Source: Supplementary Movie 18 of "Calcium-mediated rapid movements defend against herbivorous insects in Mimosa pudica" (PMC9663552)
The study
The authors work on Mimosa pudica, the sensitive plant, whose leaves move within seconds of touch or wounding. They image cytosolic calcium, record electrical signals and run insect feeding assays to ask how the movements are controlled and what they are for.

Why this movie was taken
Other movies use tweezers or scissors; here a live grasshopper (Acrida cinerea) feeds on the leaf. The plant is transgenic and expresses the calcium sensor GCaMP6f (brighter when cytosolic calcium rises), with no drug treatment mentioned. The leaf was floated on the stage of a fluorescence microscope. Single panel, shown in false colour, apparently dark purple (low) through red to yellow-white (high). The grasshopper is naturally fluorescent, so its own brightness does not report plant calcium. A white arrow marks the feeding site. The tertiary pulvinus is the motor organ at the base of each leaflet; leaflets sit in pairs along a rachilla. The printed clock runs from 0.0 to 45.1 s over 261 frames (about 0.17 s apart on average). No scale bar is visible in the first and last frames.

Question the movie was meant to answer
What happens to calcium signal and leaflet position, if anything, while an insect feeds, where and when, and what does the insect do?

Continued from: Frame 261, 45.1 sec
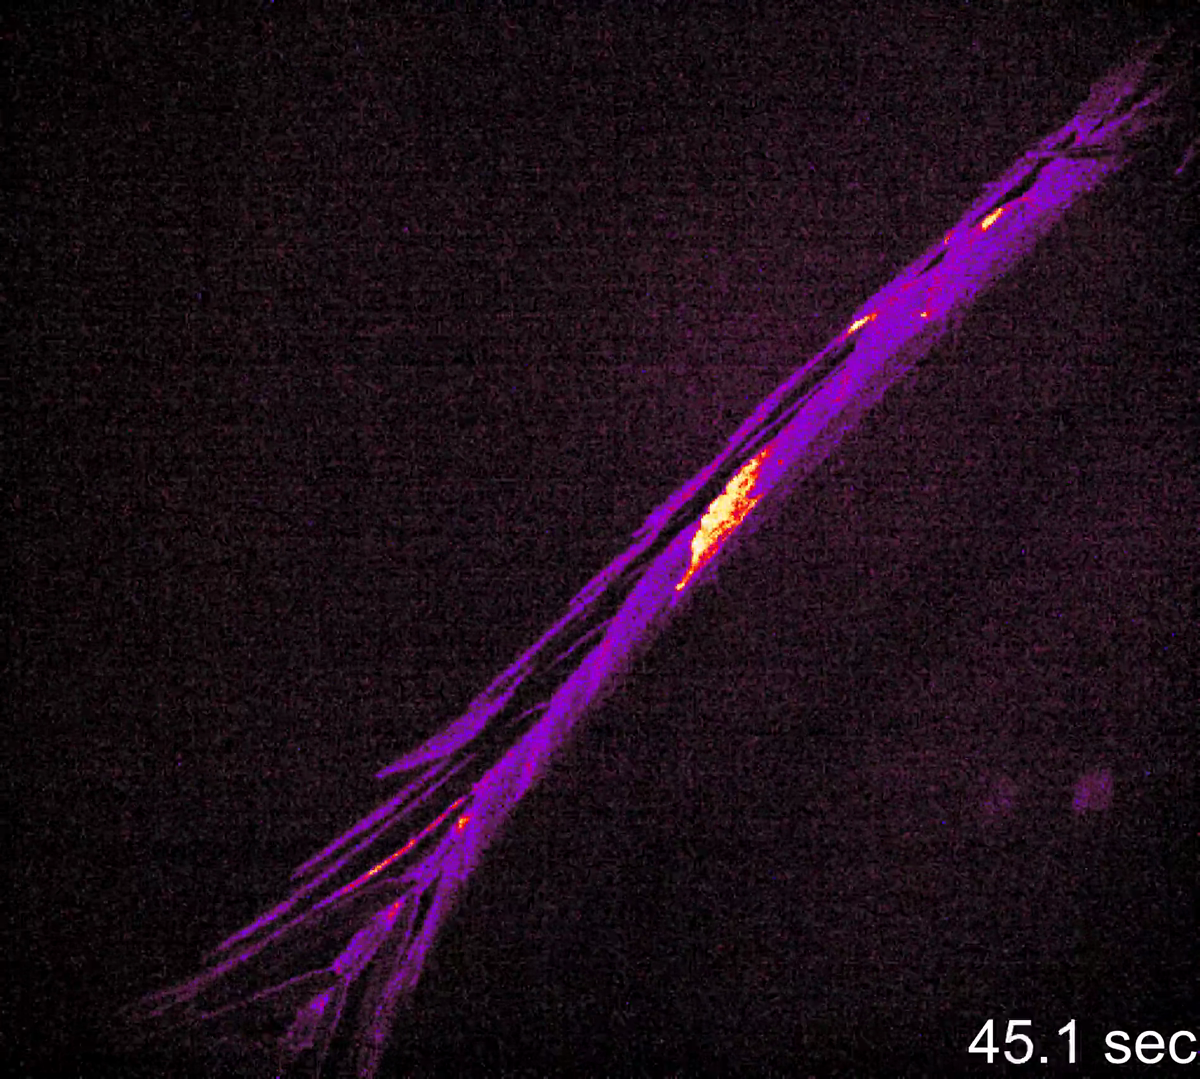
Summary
Mimosa converts leaf damage into movement: a signal reaches the tertiary pulvini, cytosolic calcium rises and, from other work, motor cells lose ions and water so that leaflets fold. Here the leaf began part-folded, probably from an earlier feeding bout nearer the tip. Gripping and bending by the grasshopper, then about ten seconds of labelled feeding (from 5.9 s), produced no detectable GCaMP6f rise. At 16.1–16.3 s the eaten leaflet's pulvinus fired; its blade began to move by about 16.5 s and lay edge-on by 17.0 s. The insect jerked, then walked toward the rachilla base. The neighbouring leaflet on the same side fired at 20.3 s and swung at once; the third node was bright by 22.7 s and its feeding-side leaflet folded at 22.9–23.4 s. The opposite leaflets of the second and third nodes folded only at about 26.4–27.2 s and 27.4–27.9 s. None was clearly spread afterwards. The insect let go at about 42.8 s. By 45.1 s most of the row was dim yet still folded, while the presumed bitten margin stayed intense.

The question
The movie answers most of this. During feeding, calcium rises at the eaten leaflet's tertiary pulvinus and that leaflet folds from about 0.2 s later; the same order is seen at the next node (20.3 s), and both sequences are clear. Firing and folding then advance toward the rachilla base, first on the feeding side and several seconds later on the opposite side. The insect hides several later onsets, and its legs could have stimulated some pulvini. The bite and any initial calcium rise there are also hidden. The grasshopper stops eating as the leaflet folds, shows no evident further feeding, and leaves (17.0–42.8 s). Closure precedes departure, but one visit without a non-moving control cannot show deterrence.

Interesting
First, the plant tolerated gripping and about ten seconds of feeding before firing. In the study's other feeding movie the first pulvini fired about 9 s after the feeding label appeared, so the delay may be typical. Damage may need to reach a vein or a threshold. I am fairly sure of the delay and unsure of its cause. Imaging the mouthparts from below, or comparing laser cuts to margin and midvein, would test it.

Second, spread was slow and one-sided. The second node fired 4 s after the first, and opposite leaflets lagged their partners by about 4 to 6 s. In the other feeding movie, on what looks like the same leaf, calcium passed nodes in about 0.4 to 0.7 s and the partners visible there folded together, except at the last node, where it stopped. In a scissor-wounding movie, a pause of about 9 s preceded a similarly fast wave. The signal may have weakened in recently stimulated tissue, or walking contact may have fired leaflets one by one. I am fairly sure of the order and have low confidence in the cause. Recording voltage and calcium at both pulvini of successive nodes after a bite, with the insect then removed, would separate these.

Third, the presumed bitten margin stayed bright for about 27 s and its intense area roughly doubled between about 26 and 33 s, with no visible outgoing wave, while pulvini faded to small spots with their leaflets still folded. Damaged cells may fail to restore calcium. I am fairly sure of the persistence, less sure that the growth is not slight turning of the blade, and less sure again that it all reports calcium. A calcium-insensitive fluorescent control and calcium-channel blockers would test this.

